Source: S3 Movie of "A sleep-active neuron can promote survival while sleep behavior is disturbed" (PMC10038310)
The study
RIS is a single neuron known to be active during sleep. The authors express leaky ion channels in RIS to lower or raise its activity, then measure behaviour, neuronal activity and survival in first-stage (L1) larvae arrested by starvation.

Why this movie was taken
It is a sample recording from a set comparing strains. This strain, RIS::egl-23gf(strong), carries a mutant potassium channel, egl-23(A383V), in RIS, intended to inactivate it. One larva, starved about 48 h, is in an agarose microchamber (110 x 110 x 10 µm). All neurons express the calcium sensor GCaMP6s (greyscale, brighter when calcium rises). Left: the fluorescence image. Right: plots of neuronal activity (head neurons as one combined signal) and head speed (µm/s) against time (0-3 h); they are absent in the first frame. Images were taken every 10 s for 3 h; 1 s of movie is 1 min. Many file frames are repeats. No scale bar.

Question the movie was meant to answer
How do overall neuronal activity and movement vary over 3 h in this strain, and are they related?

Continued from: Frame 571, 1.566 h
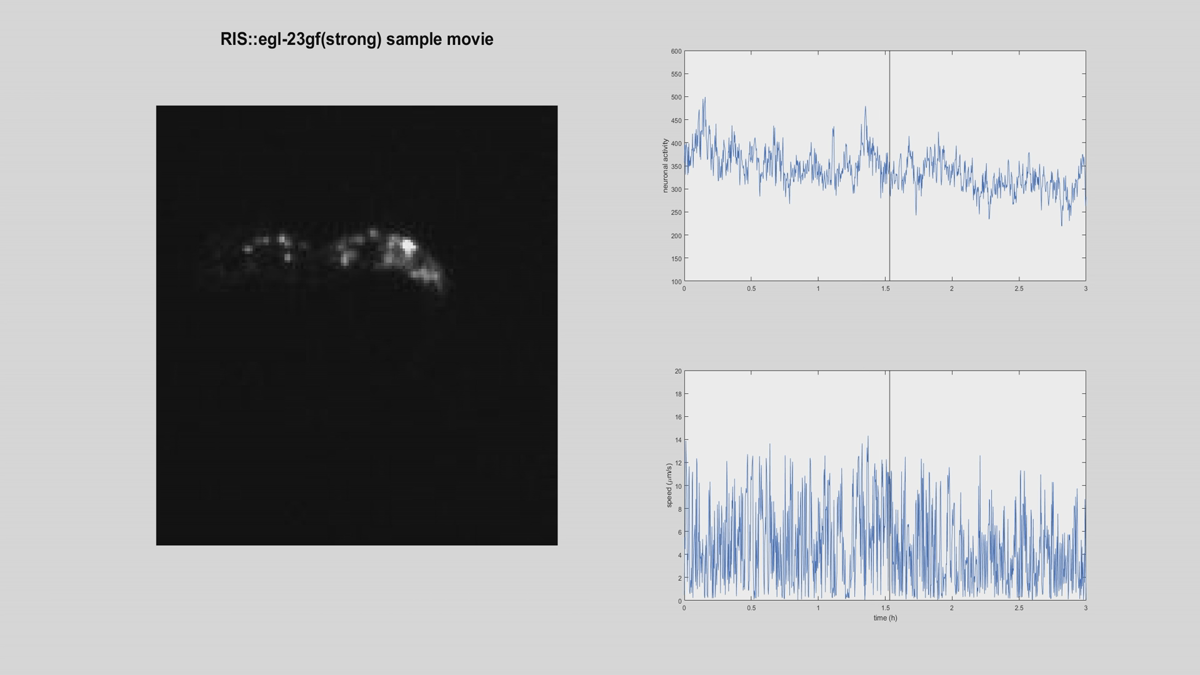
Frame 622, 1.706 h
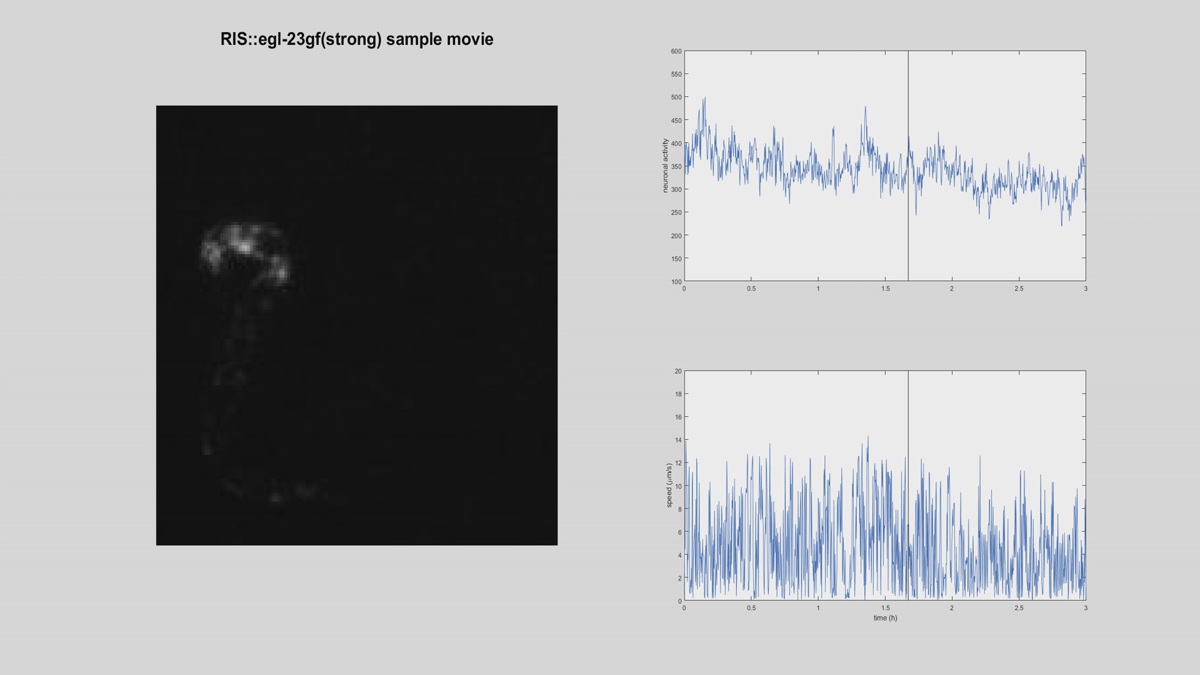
The larva switches from shuttling to a long forward run, then folds into another hairpin. It first moves in and out of the corner and down the adjoining wall, typically shifting its head by about 24 µm in 20 s, with reversals that carry its tail back to the far corner and curl it there. It briefly holds still there, for well under a minute. It then runs forward, its head passing two more corners and climbing the opposite wall within about a minute and a half. In other work, posterior touch neurons such as PLM promote forward crawling, so tail contact may have helped end the reversals, a counterpart to the nose contact suggested earlier.

The head now curls back at the end of that wall, so nose contact remains a plausible trigger for turning, although a completed turn is not visible.

Plotted calcium, mostly 310-370 units, reaches about 410 near the cursor at 1.67 h. Plotted speed does not follow the larva's own runs here either, and folding, focus and heading alter its head brightness, so the rise is not evidence for turning circuits. Waking locomotion alone still cannot test RIS silencing.

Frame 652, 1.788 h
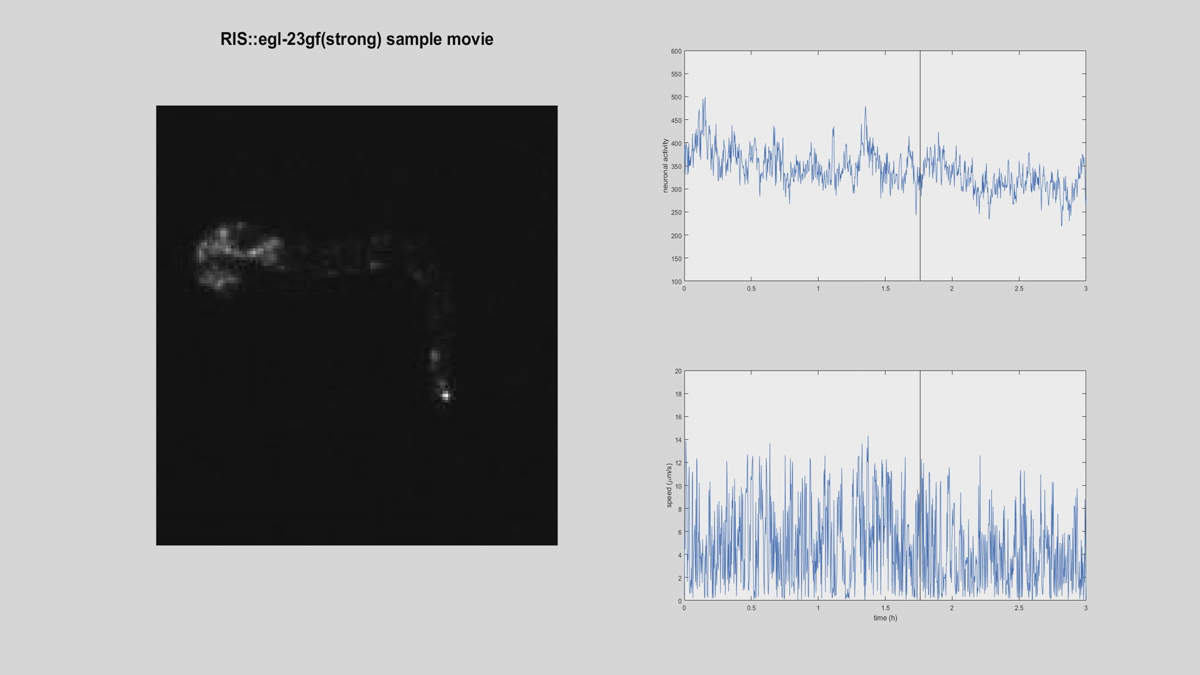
The larva completes the turn begun at the end of the wall. Its head unfolds and refolds in that corner for about a minute and a half, then leads back down the same wall while the tail is drawn around behind. This strengthens the proposed link between this corner and turning.

The larva then runs down the wall and around the next corner, where it rocks for half a minute. From there it makes a fast forward lap: its head sweeps along the next wall and is seen climbing the one beyond, its tail two walls behind. Within another 20 s the head lies folded at the corner it had left, with the body trailing correctly for forward travel. Sustained forward runs therefore alternate with the local shuttling, probably through longer bouts of B-type motor neuron drive.

Plotted calcium drops briefly to about 245 units near 1.73 h and recovers to about 330 by the cursor at 1.76 h. At that moment the larva is running down the wall, so the dip does not mark a pause in this animal. Continuous crawling is compatible with weak RIS quieting but does not demonstrate it.

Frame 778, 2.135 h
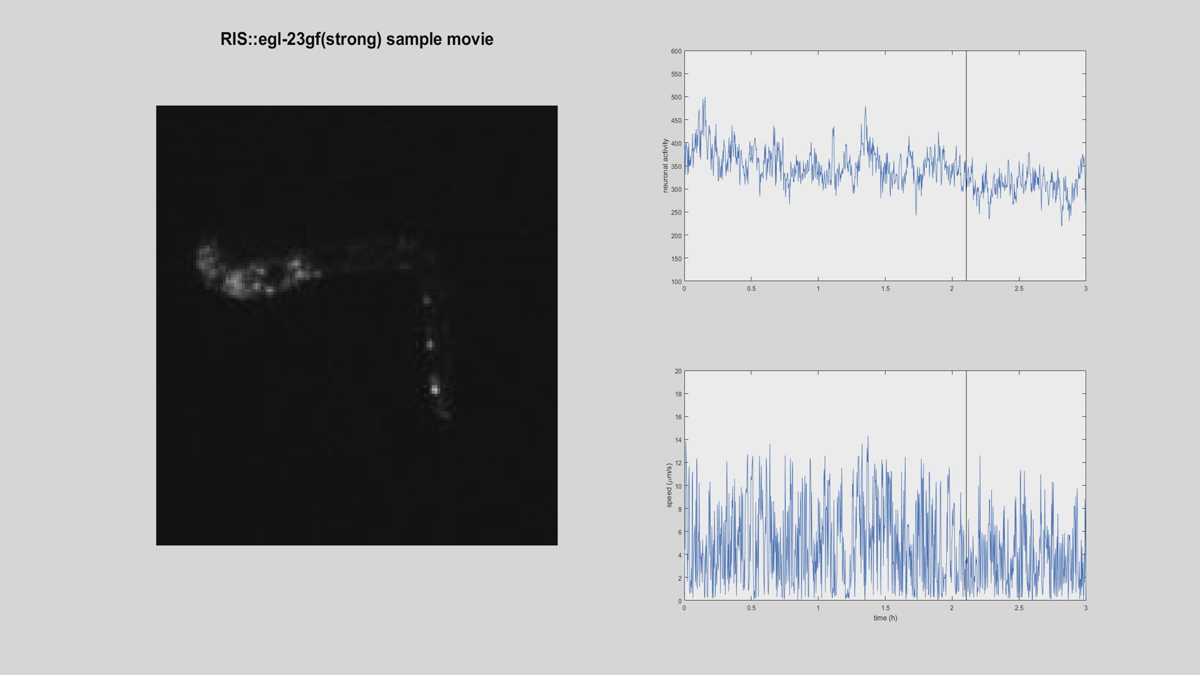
The larva stays awake, shuttling along one wall and then drifting slowly backward, with no reorientation visible. Its head first runs around the corner and beyond, withdraws near 1.83 h, and then rocks up and down the wall for about 10 min. From about 2.0 h it backs further, until its tail reaches down the far wall and its head is again at the corner it had left. The head typically shifts about 18 µm in 20 s and never stops for a minute, so the drift is the sum of many small runs and reversals, not one steady withdrawal. At the end, the head bends to one side and then toward the side of the probable ventral cord foci with little net travel, more like exploratory head movement than sleep.

Plotted calcium peaks near 420 units around 1.9 h, then falls to roughly 300-330 by the cursor at 2.10 h, as plotted speed bursts mostly weaken. This larva's own movement does not weaken in step with the plots, so they do not show its arousal falling. Persistent movement is compatible with impaired RIS output but not specific to it.

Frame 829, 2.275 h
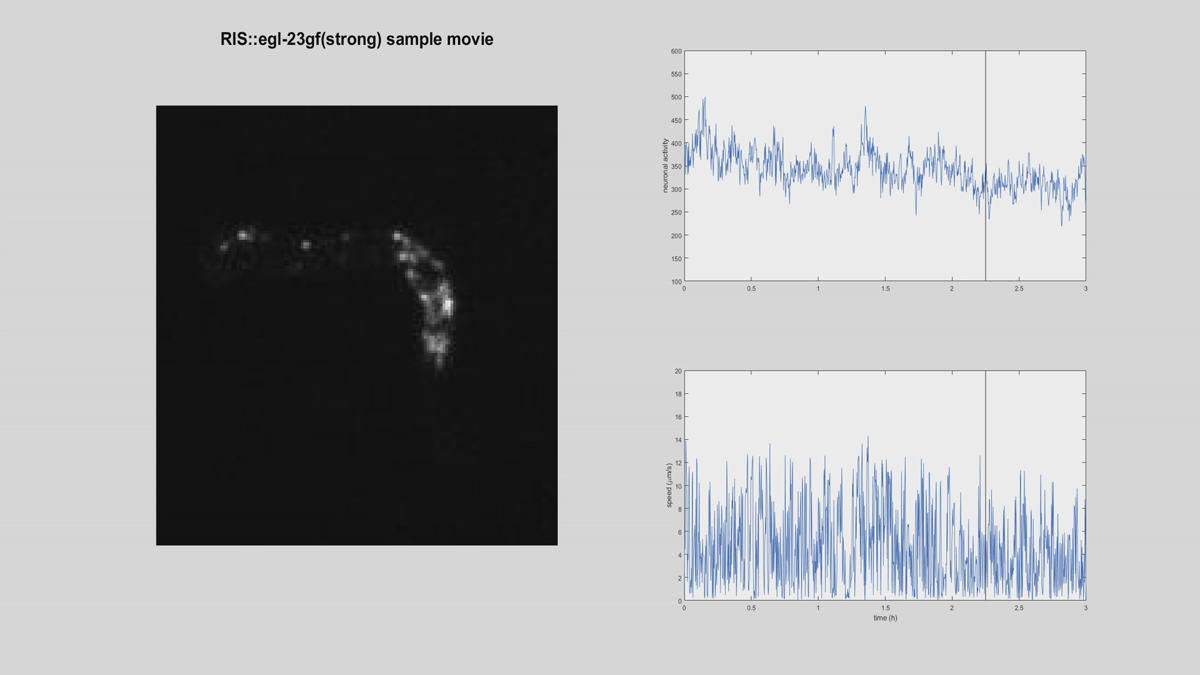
The larva explores one corner with repeated folds, then turns around and keeps shuttling. For about 4 min its head curls at the corner, now away from and now toward the probable ventral cord foci, with brief reversals between that carry the tail down the far wall. Near 2.19 h it folds fully, and within half a minute its head faces the opposite way, heading into the other corner. The foci then lie on the wall-facing side of the body, as expected if the larva turned in plane without rolling. This fits an omega-like turn, with nose contact and head-bending motor neurons such as SMD and RIV as plausible drivers.

Afterwards the larva rocks in and out of the new corner. It returns to similar postures, but between them the head shifts by about 6-31 µm every 20 s, so this is not a pause. Its head foci remain bright.

Plotted calcium is around 300 units up to the cursor at 2.25 h. There is thus no rest bout here, and no quieting to attribute to residual RIS output; continuous waking movement fits weakened RIS without establishing it.

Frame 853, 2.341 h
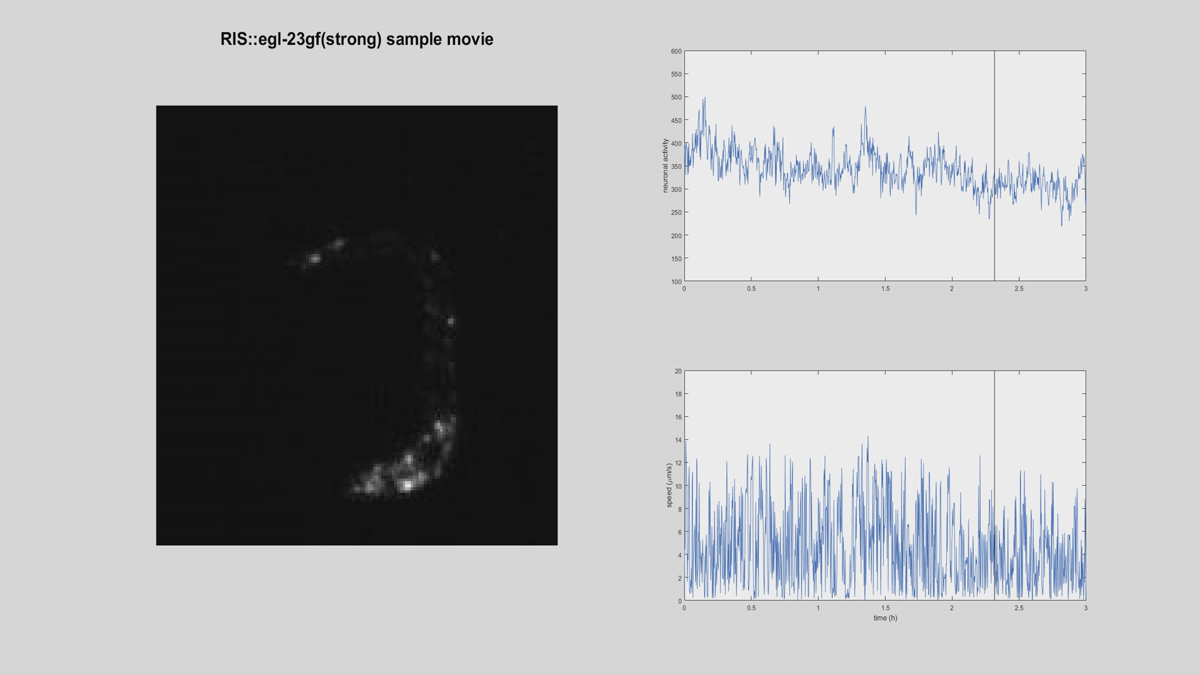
The larva continues shuttling at the corner, then commits to a forward run. For about 3 min its head backs out of the corner and re-enters it, several times over, and its trailing half looks shortened as the tail nears the far corner. It then accelerates down the wall and around the next corner within about a minute, probably as B-type motor neurons take over. That the reversals end with the tail near a corner again fits tail contact helping to switch backing to forward crawling, although the switch also happens without obvious contact.

The larva never pauses in this interval: its head shifts at least 5 µm in every 20-s step. Plotted head-neuron calcium falls briefly to about 235 units near 2.28 h, but this larva's head ganglia are then near their brightest, while it is moving. The dip therefore cannot be read as quieting in this animal, and the plots still seem to belong to another time base or another larva. Uninterrupted movement fits weak RIS quieting without proving it.

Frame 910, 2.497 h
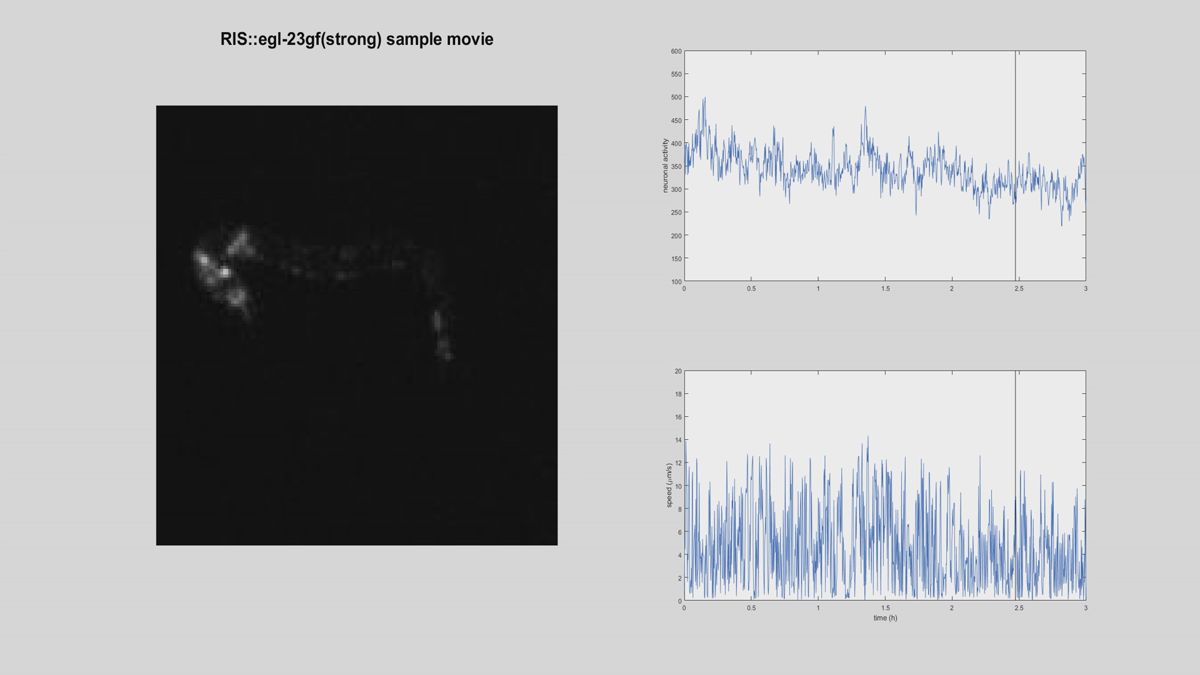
The larva stays awake and highly mobile, turning around once and then shuttling. It first continues the forward run, its head sweeping along one wall, up the next and into the corner beyond within about a minute. There the head folds back on itself, and by about 2.36 h it leads back down the same wall while its trailing half is still bunched in the corner. The visible fold supports the turning at this corner proposed earlier, with nose contact a plausible trigger.

The larva then shuttles up and down the wall. Its head enters the lower corner at least twice and withdraws each time, and near the end it backs far enough to bring the head to the upper corner, sharply bent. The tail reaches no consistent landmark at these switches, so contact is at most a bias on command interneurons.

The head typically shifts about 27 µm in 20 s, a brisk stretch for this larva, although the plotted speed averages only about 3.4 µm/s and plotted calcium stays near 290-345 units up to the cursor at 2.47 h. The plots thus do not report its vigour. Brisk crawling without rest fits weakened RIS quieting but is not specific to it.

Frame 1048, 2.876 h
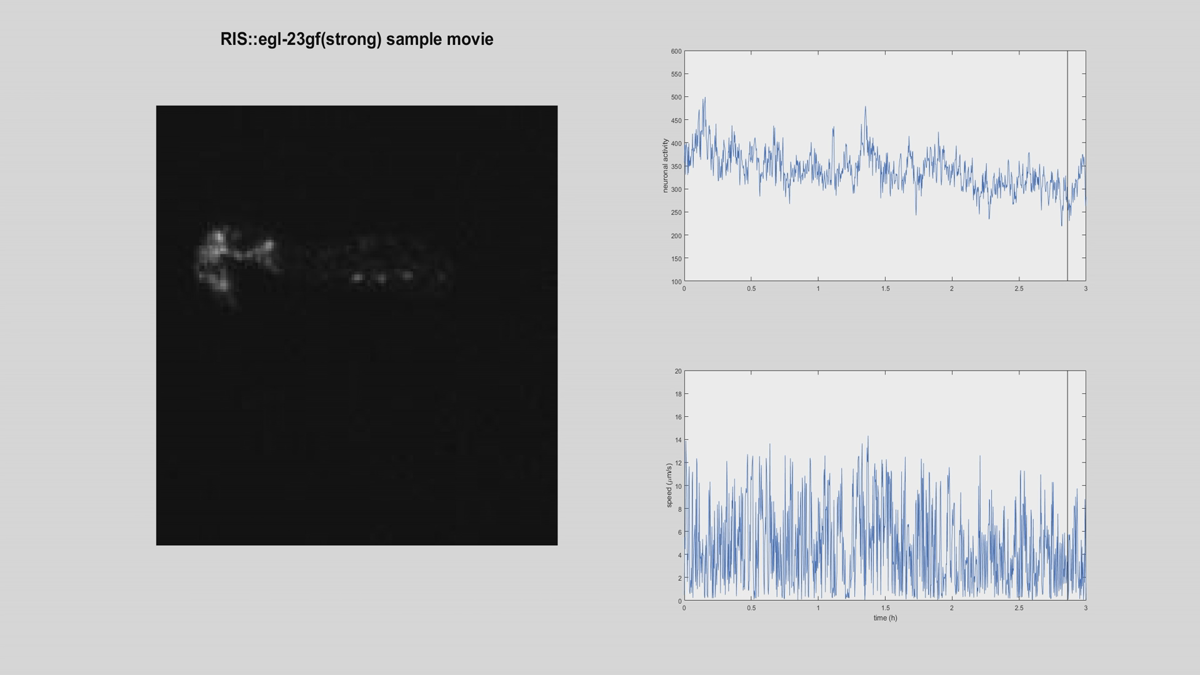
The larva remains awake and reorients at least four times. It shuttles along one wall until about 2.58 h, backs out, and faces the opposite way by 2.62 h. It turns back near 2.65 h, works at its usual corner, turns again at about 2.75-2.79 h after several folds, and has returned to its first heading by about 2.865 h. All these turns occur along one wall and its two corners.

Between the second and third turns, near 2.71-2.74 h, the larva almost stops for about a minute and a half, with its head bent. It is the longest quiet spell seen here. Its head foci stay bright, and movement then resumes, so this looks more like a waking pause than sleep, although very brief quieting is possible. A focus near the tail and a row of foci, probably ventral cord motor neurons, brighten; body roll or focus could contribute.

The plots do not register this pause: plotted speed averages nearly 4 µm/s. They instead show calcium dipping to about 220 units near 2.82 h, when this larva is shuttling around a corner. A spell this short without dimming of the head ganglia fits weak RIS quieting, but cannot exclude some residual RIS output.

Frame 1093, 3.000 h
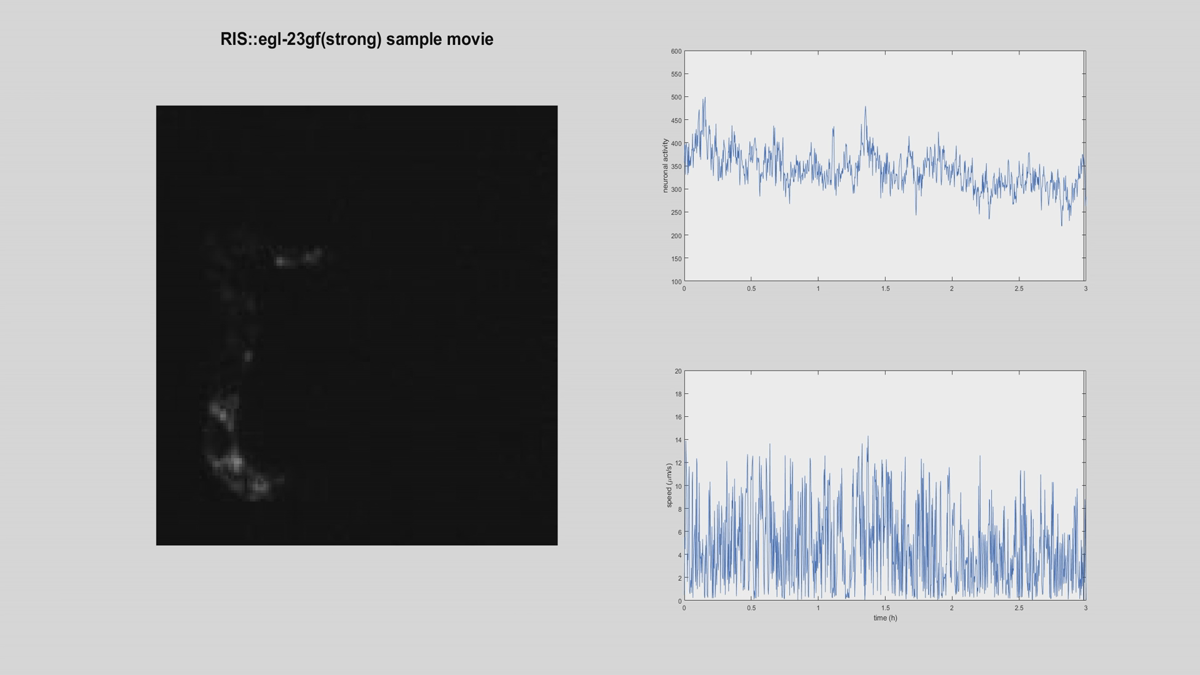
The larva ends the recording awake. It runs head-first down one wall and then shuttles in and out of the next corner, its head shifting about 18 µm in a typical 20-s step and never less than 5. Similar postures recur because it retraces the same path, not because it pauses. No turn-around is visible, so reaching this corner does not force one.

One mid-head focus is bright at times, then weaker after backing. It could be a neuron tied to forward crawling, but focus or body roll could also explain this, and its identity is unknown.

The plotted calcium climbs from about 240 to roughly 370 units by 3 h, yet this larva's head ganglia are at their dimmest over the same minutes. Their brightness depends on heading and position as well as on calcium, but the plotted recovery cannot be seen in the animal. Over 3 h the images show continuous movement with no sleep-like state, and the plots show none either, while failing to follow the larva in time. Both fit impaired RIS quieting; showing that the channel causes it requires control larvae and a direct RIS measurement.

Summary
A starved, arrested L1 larva crawls for 3 h while GCaMP6s reports calcium across its nervous system. In other work, RIS releases FLP-11 peptides during sleep, quieting wake circuits and movement [PMC4805538]; EGL-23(A383V) should leak K⁺ and hold RIS hyperpolarized, weakening that brake. RIS itself cannot be resolved here.

The larva mainly shuttles along the chamber walls, alternating short forward runs and reversals, probably through command interneurons switching between motor circuits. Its head typically shifts about 18 µm every 20 s. It changes heading about 16 times, often through a hairpin, and makes a few fast forward sweeps around the chamber (about 1.14, 1.29, 1.66, 1.76 and 2.34 h). Its longest near-stop lasts about a minute and a half (near 2.72 h) with head foci still bright. No sleep-like state appears.

The plots show head calcium peaking near 500 units at 0.15 h and 480 at 1.35 h, drifting from about 380 to 310, dipping to about 220 near 2.82 h and recovering to about 370. Plotted speed jumps between near zero and 8-14 µm/s. Neither trace follows the larva shown.

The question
The movie answers this partly. As plotted (full traces from 0.049 h onward), movement comes in frequent short bursts, while pooled head calcium fluctuates modestly. The two are almost unrelated from moment to moment (correlation about 0.04); averaged over 5 min it is about 0.37, but this disappears once the slow shared decline is removed. In the wild-type companion recording, head calcium repeatedly collapses toward 150 units as movement stops, with near-still spells of 4-10 min and a correlation of about 0.7. The contrast fits lost sleep bouts here: without switches between sleep and wakefulness, little remains to couple activity and speed.

One caution is large. In the five companion recordings of this set, head brightness and displacement in the images follow the plotted calcium and speed (rank correlations 0.5-0.98 and 0.4-0.9). In this movie they do not (about -0.1 and 0). For example, the plotted stop at 1.20-1.24 h coincides with the larva rounding a corner. The traces may be out of register or come from another larva. Images and traces independently show no sleep, but events in one cannot be matched to the other. One animal per strain, without an RIS readout, cannot establish the strain's behaviour or its cause.

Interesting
1. The larva changes heading along one wall and its two corners, often folding at the same corner (0.846, 1.302, 1.50, 2.19 h), yet visits the other corners without turning. A corner alone is therefore not enough; local chamber shape, nose touch or a place preference may contribute. Confidence is moderate for the association and low for the mechanism. Round chambers, faster imaging and touch-defective mutants such as *mec-4* (body) or *osm-9* (nose) would test it.

2. The larva reverses constantly and hardly stops. In other work, RIS also acts as a locomotion-stop neuron, and adults without it make fewer stops and fewer long reversals [PMC6736843]. Losing both sleep and stops could explain this restlessness. Confidence is low from one animal. Counting stops and reversal lengths across strains, with RIS imaged separately, would test it.

3. The larva's head ganglia look about 1.4 times brighter when it faces one way around the chamber than the other. Depth, body roll or illumination probably contributes, so single-colour brightness is not calcium alone. Confidence is moderate. A calcium-insensitive reference fluorophore, and re-extracting calcium and speed from these same images, would settle both this and the trace mismatch.

